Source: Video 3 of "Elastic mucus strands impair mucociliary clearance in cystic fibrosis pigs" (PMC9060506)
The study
The authors study how mucus and particles are carried along the airways of newborn CF pigs, which lack normal CFTR function. They track microdisks by X-ray CT in living pigs, and image mucus on excised tracheas by confocal microscopy.

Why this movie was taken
It is part of the ex vivo work, a close view of mucus on the tracheal surface. The trachea was removed from a newborn CF pig, pinned out and submerged in buffered saline at 37 °C; in these experiments methacholine was added to stimulate submucosal gland secretion. Red is fluorescent nanospheres, which label mucus; free particles can also be red. The grey channel is not explained. Cilia drive transport toward the top of the image. Single confocal view, 25x objective, scale bar 100 µm. The related figure gives 60 ms per frame; the legend says the movie is compressed from 80 s, with the last 5 s at 0.5x. Printed labels give playback speed, which changes ("800x" at the start, hard to reconcile with 80 s; "0.5x" at the end). No clock is printed.

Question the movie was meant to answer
How do a labelled mucus strand and nearby free particles move over the airway surface, in what direction and how fast?

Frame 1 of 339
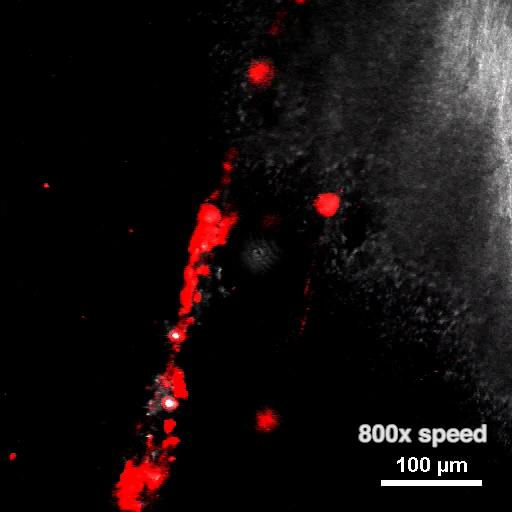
The inner surface of this CF trachea is lined with ciliated cells, whose beating normally sweeps mucus and trapped particles toward the larynx. In other work on pig airways, submucosal glands release mucus, rich in MUC5B, as strands through their ducts, while goblet cells add MUC5AC that can tether strands to the surface. CFTR normally supplies chloride, bicarbonate and the liquid that follows, helping mucus unfold and detach. Without it, gland mucus tends to stay cohesive and release poorly. Methacholine drives the glands here, and submersion rules out a simple lack of surface liquid. The test is whether strand and free particles travel together at ciliary speed.

At the start, the mucus forms an elongated strand more than 350 µm long, lying roughly along the transport axis. Nanospheres coat it in dense clumps joined by thin stretches, suggesting a cohesive but uneven gel. Small specks beside it are probably free particles. Round bodies about 25 µm across are too large to be single nanospheres and could be aggregates or mucus globules. A faint thread below one of them may be a fine mucus filament. The grey texture is probably the epithelial surface, only partly in focus. One frame cannot show whether the strand is moving or anchored.

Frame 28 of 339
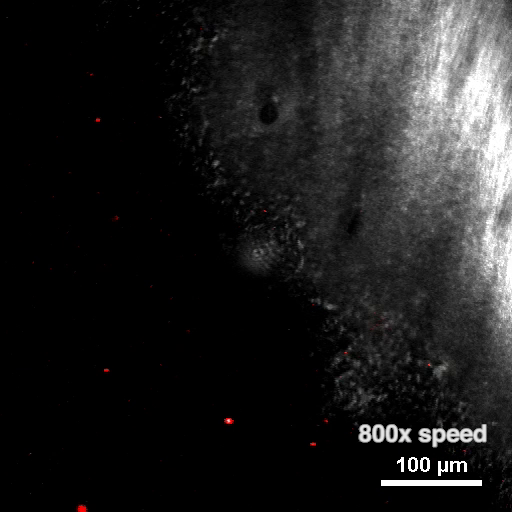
The mucus strand first swings as one cohesive body and then most likely snaps back, away from the larynx. A bright bead on it shifts by about 160 µm, mostly sideways toward the epithelium and partly backward, while dark marks in the epithelium stay nearly in place. So the strand slides relative to the tissue. Cilia alone would push it the other way, so something probably holds it at its trailing end outside the view: a tether, or tension in the gel.

The strand then hangs almost still for a few seconds, slips about 20 µm backward in one step, and in the next is gone except for one fragment. That fragment lies about 170 µm farther from the larynx than the strand's leading clump had been, and straight upstream of it. If it is that clump, the gel moved several hundred µm/s against the cilia before leaving the view. Rapid recoil of stretched mucus explains this best. Loss of focus or forward clearance would not put a fragment upstream, although one fragment cannot be matched with certainty.

Small free particles remain, but their positions change completely between samples, so they are probably mobile and fast. Their direction cannot be read at this sampling.

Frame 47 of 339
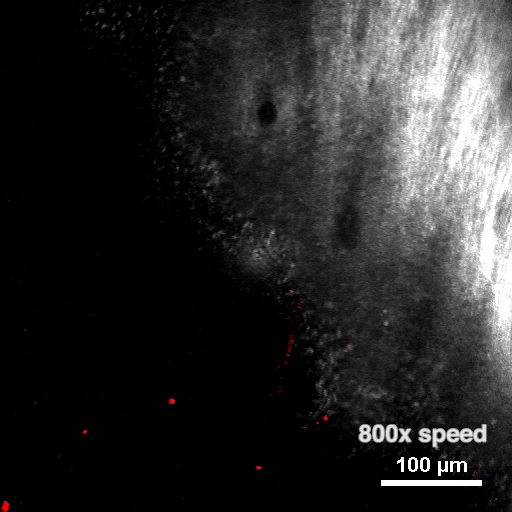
A fine mucus filament, probably, now comes into view beside the tissue edge: nanospheres line up in a faint dotted row, about 90 µm long and roughly along the airway axis. The row appears late and persists with only a small sideways shift, while the free particles in the saline are a different set at each sample. That suggests the particles in the row share a gel that moves more slowly than the liquid around it. The row could be newly pulled out, or have entered the focal slice; no link to the earlier strand is visible.

One nanosphere spot on the tissue edge stays put throughout, so it is probably stuck to the surface or to anchored mucus, and not carried by cilia.

The tissue edge spreads outward and an oval dark mark sharpens, so the focal plane is drifting relative to the tissue. This revises the first note: the speckled rim is probably the epithelial surface, and the bright streaks fibres beneath it.

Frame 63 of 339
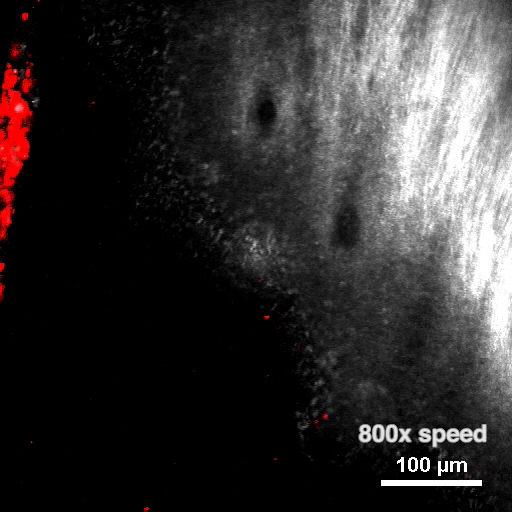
A strand of mucus is now carried rapidly toward the larynx along the side of the view away from the tissue edge. A dense leading mass enters from upstream and can be followed over several samples: its front advances about 120 µm per step, which is near 240 µm/s if each step is about half a second. A hooked clump and bright beads behind it then pass at about 75–110 µm per step. Thick masses alternate with beads and thin stretches, as if one long, uneven gel were being pulled past. So cilia can move strand material, unlike during the earlier sideways and backward slide, and any tether does not stop all transport. Its lateral shifts suggest that it also swings. It could be the earlier strand carried out again or a different one; the frames do not tell.

Nearby, a nanosphere spot becomes fixed just off the epithelial rim and keeps its place for the last few seconds, while other particles change completely. It has probably been caught in anchored mucus or on the surface, like the older fixed spot. The dotted filament vanished early, so it was either swept away or left the focal slice.

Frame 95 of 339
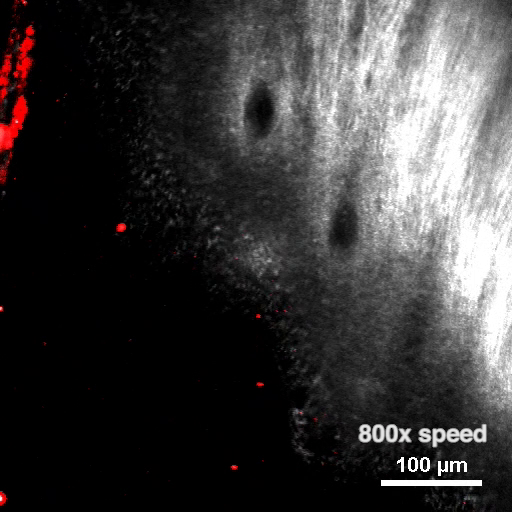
The mucus strand brakes from fast transport to a creep toward the larynx, as if tension in the gel were building until it balanced ciliary pull. Its masses advance about 80 µm in the first step, then 35–45 µm, then 20 µm, and within about four seconds they almost stop. At roughly half a second per step, that is a fall from about 150 µm/s to a few µm/s. From there one mass keeps its outline and advances only about 45 µm in uneven steps before stalling again, while dark tissue marks barely shift.

Free particles and round bodies still appear at one sample and are gone by the next, so the liquid probably keeps moving while the strand does not. Something therefore holds the strand back: an upstream tether still attached to a gland or goblet cell, or elastic tension in the gel. In piglet tracheas elsewhere, mucus bundles also move intermittently and slower than the surrounding liquid, perhaps anchored by MUC5AC (PMC5596833). Its shape holds as two parallel rows of nanospheres converging on a thicker mass, suggesting bundled filaments.

The spot just off the rim vanished early, so the last note's "caught" was too firm. The older spot on the rim stays in place but fades, probably because the focal plane is drifting.

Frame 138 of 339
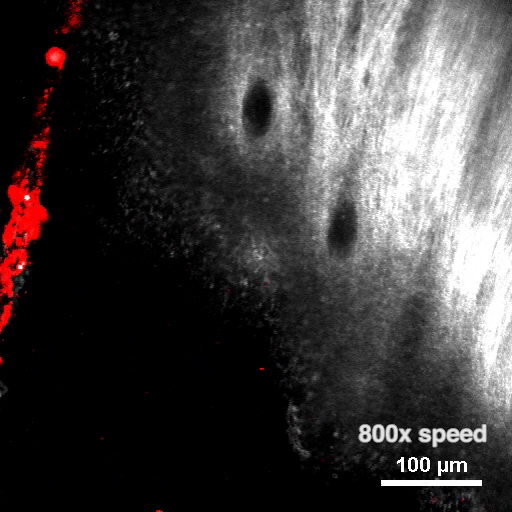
The mucus strand stops creeping toward the larynx and slips back against the ciliary direction, then swings to and fro. A round nanosphere-laden clump on it retreats by roughly 65 µm over about eight seconds, fastest midway, then moves about 45 µm forward and about 30 µm back again, while the dark tissue marks shift only a few µm. The strand also swings about 25 µm toward the epithelium at the end, bringing more of it into view. This strengthens the idea of an elastic gel held under tension: cilia probably pull it forward until a hidden attachment draws it back, although saline currents could also contribute.

Near the rim, a dotted row of nanospheres about 90 µm long reappears where the earlier row lay and stays for about seven seconds. It is probably a fine filament anchored there that drifts in and out of the focal slice. A round nanosphere-laden body climbs past it toward the larynx in steady steps, covering about 250 µm at roughly 55 µm/s. It changes position little enough to follow, so it probably drags on the filament or surface, whereas other particles come and go between samples and must be faster. The rim spot called persistent earlier fades out, more likely with the focal drift than by release.

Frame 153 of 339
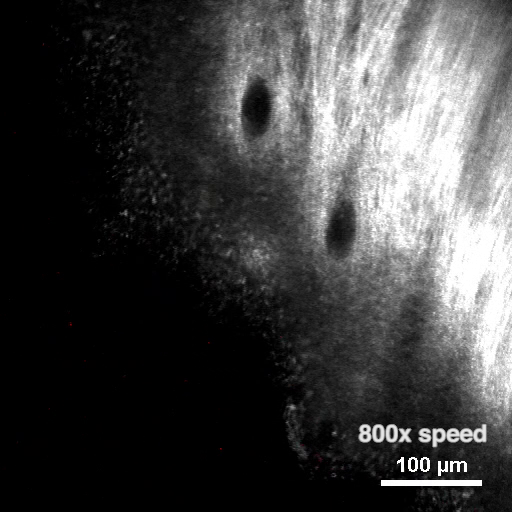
The mucus strand swings toward the epithelium as one cohesive body, then starts to retreat and apparently snaps back, away from the larynx. Its beads and clumps keep their order while a bead on the lower stretch shifts about 75 µm across the airway axis and a clump nearer the larynx shifts about 120 µm. Both end up somewhat farther from the larynx, so cilia are not carrying the strand forward here. Late in the swing both ends move about equally, so it looks less like a pivot about one upstream point than like the whole strand being drawn across. One bead and its neighbouring clump stay about 60 µm apart, so this stretch shows no clear elastic change in length. The upper part dims as it passes over the rim, probably leaving the focal slice.

The whole strand then slips about 20 µm upstream in one step. In the next, its leading beads are gone and only a dense mass remains in the part of the view farthest from the larynx; one step later nothing is left, while the tissue marks hardly move. At about half a second per step, the loss takes about a second. Recoil upstream explains this better than clearance toward the larynx, because what remains lies upstream and nothing is seen passing forward. Sparse free particles remain, appearing at different positions each time.

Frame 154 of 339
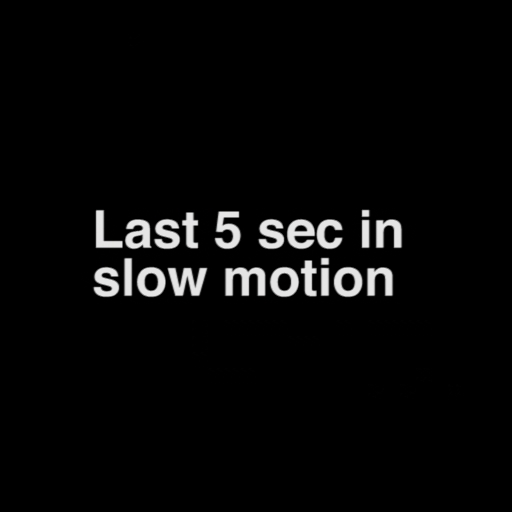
This frame is a title card, so the mucus, cilia and particles cannot be seen and no new biological event can be read. The card announces a slowed view of the last 5 s, so the coming frames probably show part of the same episode again. A strand reappearing there should not be counted as new secretion or as a return of mucus.

If the 80 s were spread evenly over the first 153 frames, each step would be about half a second. The fast forward passage of the strand would then be near 240 µm/s, its later 45 µm creep only about 4 µm/s, and its final disappearance would take about a second. These figures depend on that even spacing.

Finer time steps could show whether the strand's last retreat really ends in recoil, how fast it is, and whether the liquid moves backward with it. They may also let single free particles be followed, giving the direction and speed of ciliary transport beside the mucus.

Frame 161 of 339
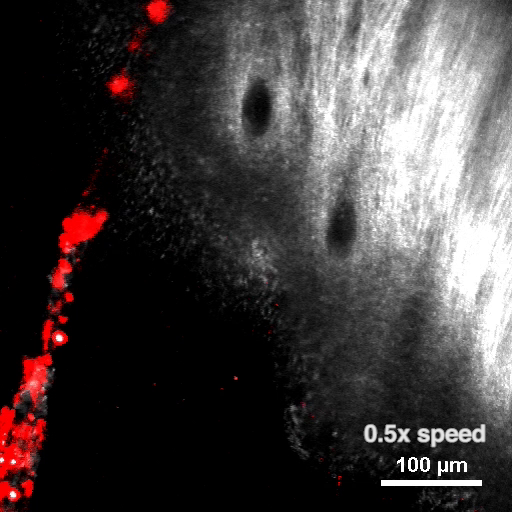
The slowed replay opens with the mucus as a long, uneven strand, about 500 µm from its thick end, farther from the larynx, to its leading beads. No motion can be measured yet, because the preceding view was the title card, and the strand's return is not new secretion.

Its structure suggests where the gel is weak. The thick lower part, densely coated with nanospheres, tapers to a clump. From there a faint dotted thread about 50 µm long points toward two larger beads near the epithelial rim. Between thread and beads the label is lost, so they may be joined by a filament too thin or out of focus to see, or already be separate. Such a bridge could be gel drawn thin by ciliary pull against the heavier mass, but this is a guess.

Grey patches inside the thick part suggest reflective material, perhaps shed cells or poorly labelled mucus. At 60 ms per recorded image the replay is about eight times finer than before, though most images are shown twice. A particle carried at several hundred µm/s would then move only a few tens of µm between images and could be followed.

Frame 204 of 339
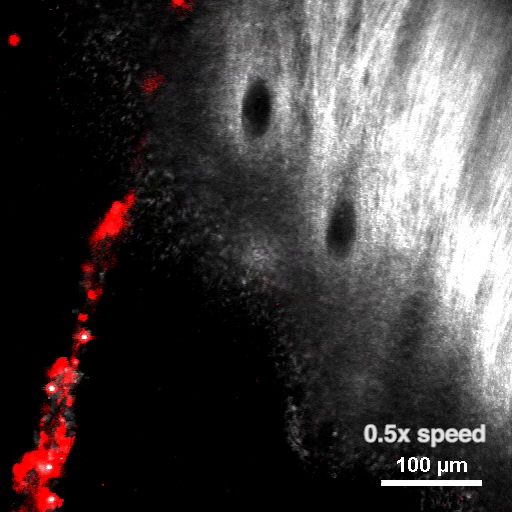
The mucus strand swings toward the epithelium as one connected body and makes almost no headway toward the larynx, while free particles stream past it in that direction. A bright bead on it moves about 25 µm sideways at a fairly steady pace, dipping about 5 µm backward and then recovering, while the dark tissue marks stay still. That is roughly 17–20 µm/s across the ciliary axis. Beads nearer the upstream end swing farther, about 35–40 µm, so the visible strand is not simply pivoting about an anchor just outside the view.

The leading beads move with the lower mass, and their spacing across the dim gap hardly changes. This weakens the earlier option that they were already separate and favours a thin, poorly labelled bridge. The clump behind the bridge draws into a slanted point, as gel under pull would, although tilting could look the same. The beads dim as they pass over the rim, probably leaving the slice.

Single free particles can now be followed over three or four images. They advance about 28–30 µm each time, or roughly 450–580 µm/s, toward the larynx. So ciliary flow is strong right beside the stalled strand. A hidden upstream hold working against that flow would explain the stall.

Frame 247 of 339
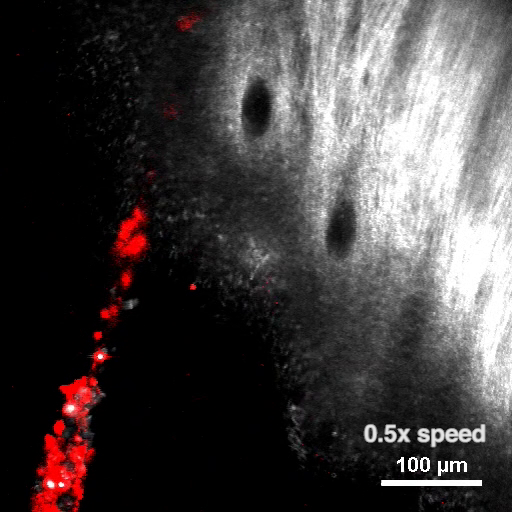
The mucus strand changes from swinging toward the epithelium to retreating along its own length, away from the larynx. A bright bead on it first moves about 20 µm sideways with little backward movement, then the sideways motion stops and slightly reverses while the retreat accelerates, reaching about 20 µm in total. The final pace is near 30 µm/s against the ciliary direction, while the tissue marks stay still.

Free particles meanwhile keep moving toward the larynx, at about 20–35 µm per image, or several hundred µm/s. The liquid is therefore not carrying the strand backward. The bead and the clump behind it keep their spacing, so this stretch slides without clear shortening. Together these favour a pull from the hidden upstream end, probably a tether or stretched gel. A freely recoiling gel would normally start fast and slow down, so a changing ciliary load, or a hold that is slowly letting go, may shape this gradual start.

A nanosphere-laden globule climbs beside the thick part at first near 150 µm/s, then slows almost to a stop and fades, as if dragging on the strand. Lumps also appear on the strand's outer flank and then move with it; the strand has probably rotated, or caught particles.

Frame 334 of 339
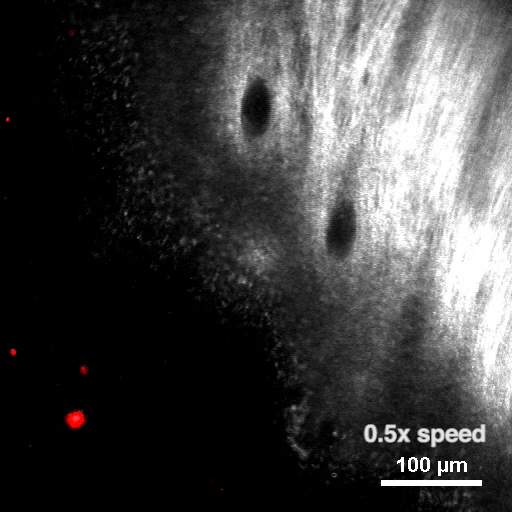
The mucus strand now recoils: it accelerates away from the larynx and then snaps out of view upstream, against the beating cilia. The bright bead slips back about 70 µm in one second, speeding up from about 50 to 250 µm/s and moving about 30 µm away from the epithelium. The strand shortens by only about 7%, so the stored stretch probably lies mostly upstream, outside the view. Between one image and the next the continuous strand is then gone. Fragments and dense masses, too changed to match one by one, appear far upstream and shifted toward the epithelium over the next four images, and the last is cut off at the upstream edge. The view is clear within about 0.35 s, so the leading bead must have travelled at more than 1 mm/s if it left that way.

A free particle beside the retreating strand advances about 180 µm in six images, near 500 µm/s, toward the larynx. A backward current therefore cannot explain the recoil. Sudden release of a hold on the laryngeal side, with an elastic tether still attached upstream, fits best; neither end is seen.

The strand leaves no labelled remnant in focus. Particles and a round globule, probably nanosphere-laden mucus, then travel toward the larynx at about 400–550 µm/s, as before the recoil, so the cilia keep working.

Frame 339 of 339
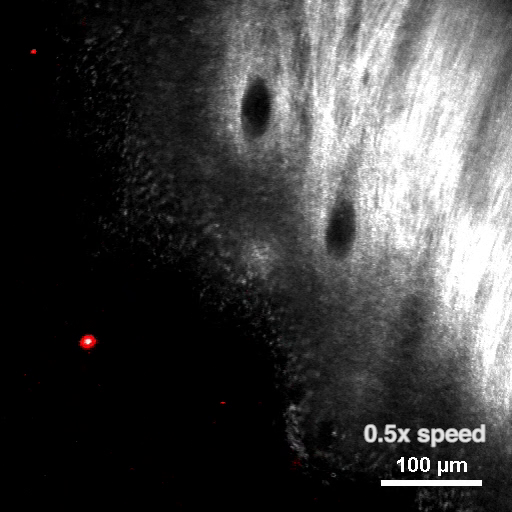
Ciliary transport goes on undisturbed once the strand has recoiled: the round mucus globule and several free particles all travel toward the larynx at a steady pace while the tissue marks stay still. The globule advances about 77 µm, drifting about 12 µm toward the epithelium, and a small particle near the rim keeps a similar pace. Two more, entering far from the larynx, do the same. That is roughly 400–550 µm/s, depending on whether the 60 ms frame interval or the 5 s timing is used, and it matches particles followed while the strand was present.

Large and small bodies move alike, so they are probably untethered and carried in the same liquid flow. Cilia therefore seem to work here without CFTR, and what held the strand back, and drew it upstream against this flow, was probably the strand itself: an elastic gel still attached upstream. Its attachment point remains unseen.

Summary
Ciliated epithelium normally carries liquid and mucus toward the larynx. Here, a cohesive nanosphere-coated mucus strand on a CF trachea behaves like a loaded elastic band. Early on (frames 1–18, about 0–9 s if 80 s spans frames 1–153 evenly) it swings toward the epithelium and probably snaps back upstream. Strand material then enters from upstream, is carried quickly toward the larynx (frames 49–64, about 25–33 s), brakes, creeps about 45 µm forward and stalls (to frame 96, about 50 s). It slips back about 65 µm and oscillates (to frame 138, about 72 s), swings toward the epithelium, and is lost upstream (frames 149–151). The slowed last 5 s (frames 161–339) repeat this ending and show an accelerating retreat followed by abrupt recoil (frames 247–276). Free particles move toward the larynx before, during and after it. Cilia therefore keep driving flow, while an unseen elastic attachment upstream probably restrains the strand. In another movie of this study, strands on a methacholine-treated CF trachea stay drawn out until a reducing agent, TCEP, cuts them, which supports tethering at gland ducts.

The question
The movie largely answers it. Free particles travel toward the larynx at roughly 400–580 µm/s throughout the slowed sequence. The strand moves both ways: forward at about 240 µm/s when it enters (frames 49–52, even spacing assumed), slowing to about 4 µm/s (72–96); across the axis at about 20 µm/s (161–204); then backward, accelerating from about 30 to 250 µm/s (240–265), and leaving upstream probably at more than 1 mm/s (265–276). So the strand makes far less net progress than the liquid around it; in piglet tracheas elsewhere, bundles also lag behind the liquid (PMC5596833). Speeds depend on the 60 ms interval or the 5 s timing. Tethering remains an inference, because no attachment is visible.

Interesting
1. The strand's retreat accelerates before the snap, with only about 7% shortening (frames 247–265), while nearby particles still move forward. A hold on the laryngeal side may yield gradually, with the stored stretch in a hidden upstream segment. Confidence: high for the motion and against a backward current, low for what lets go. Test: image both ends of a strand at high speed, then cut it upstream or downstream.

2. The strand alternates thick masses with a thin, poorly labelled bridge, and beads across it move together (161–204). It may contain different mucins, or gel drawn thin where it could later break; in other work nanospheres bind thin goblet-cell threads better than MUC5B bundles (PMC10018425). Confidence: moderate for connection, low for composition. Test: label MUC5B and MUC5AC in three dimensions, and measure local strain.

3. A fine dotted filament near the rim comes and goes at nearly the same place (frames 44–47 and 100–113), and a round body climbs past it at only about 55 µm/s, roughly a tenth of free-particle speed. Anchored threads may slow cargo that touches them. Confidence: moderate for the slow motion, low for contact. Test: z-stacks with MUC5AC label while tracking particles at full frame rate.

